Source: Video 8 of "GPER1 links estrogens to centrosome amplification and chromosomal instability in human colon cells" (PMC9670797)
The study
The authors expose human colon cell lines to low concentrations of estrogenic substances (17β-estradiol, bisphenol A, diethylstilbestrol) and examine centrosomes, mitosis and chromosome number, and whether the estrogen receptor GPER1 is involved.

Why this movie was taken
It belongs to a set of live recordings of mitosis in the colorectal cancer line HCT116 under different treatments. This cell was treated with 5 nM nocodazole, a microtubule drug used here as a comparison for the estrogenic substances; treatment began about 40-45 h before imaging and continued during it. Cells grew asynchronously and were transfected with GFP-tagged histone H2B (green), which marks chromosomes; spindle and centrosomes are not labelled. Single panel, 40x objective, z-spacing 2 µm, one image every 2 min. The clip has 22 frames, so about 42 min if every time point is kept; no clock is printed. Scale bar 5 µm. Other labelled nuclei may be in view.

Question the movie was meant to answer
How do the chromosomes of a cell treated with low-dose nocodazole behave during mitosis, and with what timing?

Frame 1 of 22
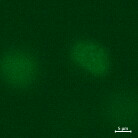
These HCT116 cells carry H2B-GFP in their nucleosomes, so the signal follows the chromatin while the spindle that will move it stays unseen. In a normal mitosis the chromatin condenses, the nuclear envelope breaks down, and kinetochores capture microtubules growing from two centrosomes. The chromosomes then gather at a metaphase plate, and the checkpoint holds back anaphase until kinetochores are attached. Nocodazole binds tubulin. High doses depolymerise the spindle and arrest cells, but in other work nanomolar doses mainly dampen microtubule dynamics, so a spindle can still form yet may correct attachment errors poorly. The movie therefore asks whether this cell aligns its chromosomes, how long that takes, and whether any lag at anaphase.

At the start, the central cell has not yet formed a plate or visibly separate chromosomes. Its chromatin still fills a broad, one-sided oval roughly 12 µm long, with a smooth outline that suggests an intact nuclear envelope. The faint mottling could be early prophase condensation or ordinary interphase heterochromatin; the weak, soft signal cannot decide between them. Late G2 or early prophase is my guess, mainly because this cell was chosen for a mitosis recording. The neighbouring nuclei, diffuse and probably out of focus, show no mitotic figures.

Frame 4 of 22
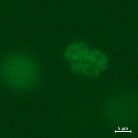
The cell is entering mitosis: its chromatin condenses, and by now the nuclear envelope has probably just broken down, putting it at the prophase-prometaphase transition. Over about 6 min, the H2B-GFP signal resolves from a soft oval into coarse clumps with dark gaps between them. The outline stays fairly smooth at first, then in the last 2 min becomes ragged and lobed, with a notch on one side and a cleft on the other. This supports the earlier guess of late G2 or prophase, although better focus explains some of the early sharpening.

Microtubules growing from the centrosomes probably make these indentations, either by dynein pulling on the envelope or by pushing into the chromatin once it opens. Deep folding of a still-intact envelope would look similar. If microtubules are responsible, 5 nM nocodazole has left them able to move chromatin. No plate has formed. The neighbours remain diffuse.

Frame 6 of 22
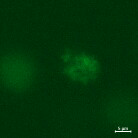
The cell is now in prometaphase: its chromosomes are being gathered inward, and the projecting clumps make it more certain that the nuclear envelope has opened. Within 2 min the lobed chromatin breaks into uneven arms around a denser core. Two minutes later most of it has drawn into a rounder cluster about 10 µm across, down from a mass about 13 µm long.

Dynein and kinetochore-bound microtubules may do this pulling, but the gathering alone does not prove a working spindle. In other work on human cells, HCT116 among those that form it, an actomyosin network around the nucleus contracts just after envelope breakdown and pushes outer chromosomes inward. That contribution persists when microtubules are removed with nocodazole [PMC13258745]. Chromatin compaction could also contribute.

The cluster encloses a small dark gap. In other human cells, early prometaphase chromosomes form a ring around the growing spindle, and this could be one seen obliquely; a chance space between arms or a rosette around unseparated poles would look alike.

A small clump, left from the earlier lobe, remains at the edge, almost separate. It probably holds one or a few chromosomes not yet congressed, which is common this early and not yet an error. There is still no plate.

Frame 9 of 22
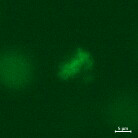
The cell is now congressing its chromosomes: the round cluster first opens into a U, then within the next 2 min most of it collapses into a bar, the first recognisable metaphase plate. The bar is about 10-12 µm long and 4-5 µm wide, and in the last 2 min it keeps its width. A plate with one main plane suggests that two poles now dominate, so 5 nM nocodazole has not blocked spindle assembly. The rosette around unseparated poles that I considered earlier now looks unlikely.

The arrangement is not purely bipolar-looking, though. As the bar forms, a dim arm curves away from one of its ends and arches over one side, reaching about 7 µm from the plate axis. By now it has shrunk to a hooked end and a separate faint clump about 6 µm off the axis. A temporary third pole could hold chromosomes in such an arm; a DES-treated cell from this study, described as transiently multipolar, shows a very similar bar with a side loop. Chromosomes still awaiting transport by motors such as CENP-E, or attached to one pole only, would also fit, and without labelled poles these cannot be separated.

The earlier outlying clump on the opposite side shrinks to a dot at the plate edge and then joins it. Only about 10 min after probable envelope breakdown, off-plate chromosomes are still ordinary, and there is no anaphase.

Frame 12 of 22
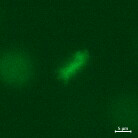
The cell has finished most of its congression and now holds a compact metaphase plate about 16 min after probable envelope breakdown. Over the first 4 min the faint off-axis clump fades and the hooked end shortens to a spur, then a small fork, until little signal remains beside the plate. By now the chromosomes form a straighter bar about 12 µm long and 3.5-4 µm wide. This order suggests that the stragglers were carried into the plate and gained attachments to both poles, although a chromosome out of focus could be missed.

The straightening means that two poles now balance their pull. It does not exclude a third pole earlier: in other colorectal cancer cells, extra poles appear to cluster into two before anaphase, and the multipolar stage favours merotelic kinetochores, attached to both poles at once [PMC2719800]. If the side arm marked such a pole, it was gone within about 6-8 min.

A short projection persists at one end, probably a chromosome arm or a chromosome still settling. The plate remains unsplit, so anaphase has not begun. So far 5 nM nocodazole has not blocked alignment, but a tidy plate can hide merotelic attachments, which the checkpoint largely misses and which would show only as anaphase laggards.

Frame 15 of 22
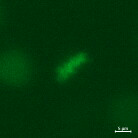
The cell is holding metaphase. Its chromosomes remain in one unsplit plate, about 12 µm by 4 µm, roughly 22 min after probable envelope breakdown and 14 min after the bar first became recognisable. Staying this compact suggests that opposing kinetochore pulls still balance and sister cohesion still holds, so separase is probably not yet active.

The projection left at one end merges into a rounder edge, which supports a settling chromosome or arm. At the opposite end, a thin, faint spur about 2 µm long extends and then largely withdraws within 2 min. This is probably an arm swept outward by chromokinesins or a peripheral chromosome oscillating, though a shift in focus could produce it.

The checkpoint may be waiting for a last kinetochore, or it may already be satisfied while cyclin B and securin are degraded; H2B cannot tell these apart. In other work, HCT116 cells took about 23 ± 6 min from the onset of cell rounding to anaphase [PMC2719800], so this wait is within the usual range and does not yet indicate a nocodazole delay.

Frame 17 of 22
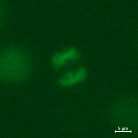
The cell has entered anaphase: its sister chromatids have separated and are moving toward opposite poles. For the first 2 min the chromosomes still form one unsplit plate. By the next image they are two masses, each about 9 µm long, with centres about 7 µm apart. APC/C presumably triggered securin loss and separase cleavage of cohesin once the checkpoint was satisfied. Probable envelope breakdown to anaphase took 24-26 min. That is close to the published HCT116 average cited earlier, so there is no mitotic arrest; a DMSO-treated cell from this study took about 18-20 min, so a delay of a few minutes cannot be excluded from single cells.

Separating at least 3 µm/min between the masses requires a working bipolar spindle, with kinetochore fibres shortening and perhaps poles already moving apart. The sets are also turned about 15° from the former plate, so the spindle probably rotated as anaphase began. The two masses carry nearly equal H2B-GFP signal, which makes a multipolar division unlikely.

Both masses have extensions toward the midzone: the ends of one curve inward, and a small bump and one end protrude from the other. These are probably trailing arms, though a mildly lagging merotelic chromatid could look alike. No separate laggard or bridge is visible between them, but a small one could be lost out of focus.

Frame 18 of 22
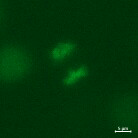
The cell is moving further into anaphase, with its two chromatid sets still separating but now more slowly. Their centres part from about 7 to 9 µm in 2 min, or roughly 0.9 µm/min, against at least 3 µm/min in the previous interval. This slowing fits most of the kinetochore-fibre shortening being over, with spindle elongation (anaphase B) probably contributing more. Poles and midzone are unlabelled, and tilt would hide some of the distance.

Each set also shortens from about 9 to 8-8.5 µm, and the ends of one that curved toward the midzone have drawn in, leaving an oval. The other set is a straighter bar with a smaller inward bump. These extensions were therefore probably trailing arms, and the merotelic alternative weakens. The space between the sets looks empty, so neither a laggard nor a bridge is visible, although a small one could be out of focus.

The line joining the sets turns only about 5°, so the spindle has nearly stopped rotating.

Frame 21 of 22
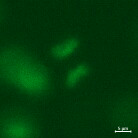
The cell is probably passing from late anaphase into telophase, 8-10 min after the sisters parted. Its two chromatid sets have nearly stopped separating: their centres stay about 8.5-9 µm apart for 4 min, then reach roughly 9 µm. Kinetochore-fibre shortening is therefore probably complete. My earlier suggestion that anaphase B was taking over gets little support, although tilt could hide elongation and damped microtubules might limit it. A similar plateau follows anaphase in an estradiol-treated cell from this study, so it need not be a nocodazole effect.

The set whose inward bump I noted now bends into a bean, convex toward the midzone and hollow toward its pole. Late-anaphase chromosomes in other human cells often curve around the pole this way, so the bump was probably part of this bend rather than a lagging chromatid. The other set dims and rounds for 4 min, then looks elongated again; it probably tilted or left the focal plane briefly. Both sets end smoother, as they would during envelope reassembly and early decondensation. The bright labelled bodies that arrive nearby in the last 2 min are probably loose cells drifting in, since the more distant resident nucleus keeps its brightness and position.

No laggard or bridge is visible between the sets. Unlabelled membrane leaves cytokinesis unknown, and equal chromosome number cannot be judged.

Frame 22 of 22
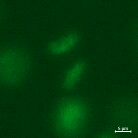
The cell ends the clip with its two chromatid sets still apart and again separating, their centres about 10 µm apart against roughly 9 µm before. This gain of about 1 µm in 2 min revives spindle elongation, though tilt or daughter cells moving apart could also explain it. The set nearer the bright body now beside it has lost its bend and looks like a dimmer, straighter bar, while its sister curves, hollow toward its pole. Such curvature fits chromosomes drawn around a pole, but rotation of either set could alter its outline.

Both sets are also longer and dimmer, with nearly the same total signal, as expected if chromatin is starting to loosen, or if both lie slightly out of focus. Neither has rounded into a daughter nucleus, so late anaphase or early telophase is the safest call. The bright bodies have moved too far for ordinary crawling in 2 min, whereas the two resident neighbours are close to where they were before the bodies arrived and equally bright. The bodies are therefore probably loose cells floating past, not a focal shift or a gap in the recording.

Overall, this cell aligned and separated its chromosomes without arrest or a clear laggard or bridge, after a temporary side arm beside the young plate. That does not exclude missegregation or rarer errors in other cells.

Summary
This HCT116 cell completed a two-way chromosome division in 5 nM nocodazole. H2B-GFP shows only the chromatin, so spindle action is inferred. In mitosis, kinetochores attach to microtubules from two poles, the checkpoint delays anaphase until attachment, and cohesin cleavage then frees the sisters.

The cell starts with smooth, oval chromatin, probably in late G2 or prophase. Its chromatin becomes clumped and ragged by about 6 min, when the envelope probably breaks down. By 10 min the chromosomes form a compact cluster with one outlying clump. At 14 min most of them form a first plate, but a dim arm arches from one end over one side. The arm shrinks to a hook and a faint clump, and has merged with the plate by about 20-22 min. The plate then holds unsplit until about 30 min. By 32 min the sisters have separated, their centres about 7 µm apart. Separation then slows, reaching about 9 µm at 34 min and 10 µm at 42 min. The sets remain elongated, so the cell ends in late anaphase or early telophase, with cytokinesis unresolved.

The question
The movie answers partly. For this cell, chromosome behaviour and timing are fairly clear: prometaphase clustering (frame 6), a plate with a side arm (8-10), a compact aligned plate (12-16) and two separated sets (17-18). Probable envelope breakdown to anaphase took 24-26 min, if no time points were skipped. Other HCT116 cells took 23 ± 6 min from rounding to anaphase [PMC2719800], and the DMSO-treated cell of this study about 18-20 min. I see no arrest, multipolar division, persistent unaligned chromosome, or clear laggard or bridge.

Extensions facing the midzone in frame 17 were probably trailing arms, but a mildly lagging chromatid cannot be excluded. With 2 µm z-spacing and soft focus, a small one could be missed. One cell cannot show whether nocodazole changes timing or error frequency.

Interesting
First, the side arm beside the young plate resembles that in a DES-treated cell from this study described as transiently multipolar. A short-lived third pole that later clustered with another could explain it, and in other colorectal cancer cells multipolar stages of this kind favour merotelic attachments [PMC2719800]. Late-congressing chromosomes on a bipolar spindle would also fit. Confidence is good for the arm and low for the extra pole. Labelled centrosomes and microtubules would decide.

Second, set separation nearly pauses at 8.5-9 µm between 34 and 40 min, then resumes. Damped microtubules might limit spindle elongation, but tilt could mimic this, and an estradiol-treated cell shows a similar plateau. Confidence in a drug effect is low. Centrosomes tracked in 3D, with and without nocodazole, would separate pole movement from chromosome-to-pole movement.

Third, the chromatin moves about 5 µm toward the neighbour beside it between the start and 28 min, even allowing for that neighbour's own shift. Cell rounding or cortical dynein pulling on the spindle could do this. Confidence is moderate for the movement and low for the mechanism. A membrane marker would distinguish whole-cell from spindle movement, and dynein inhibition started after plate formation would test cortical pulling.

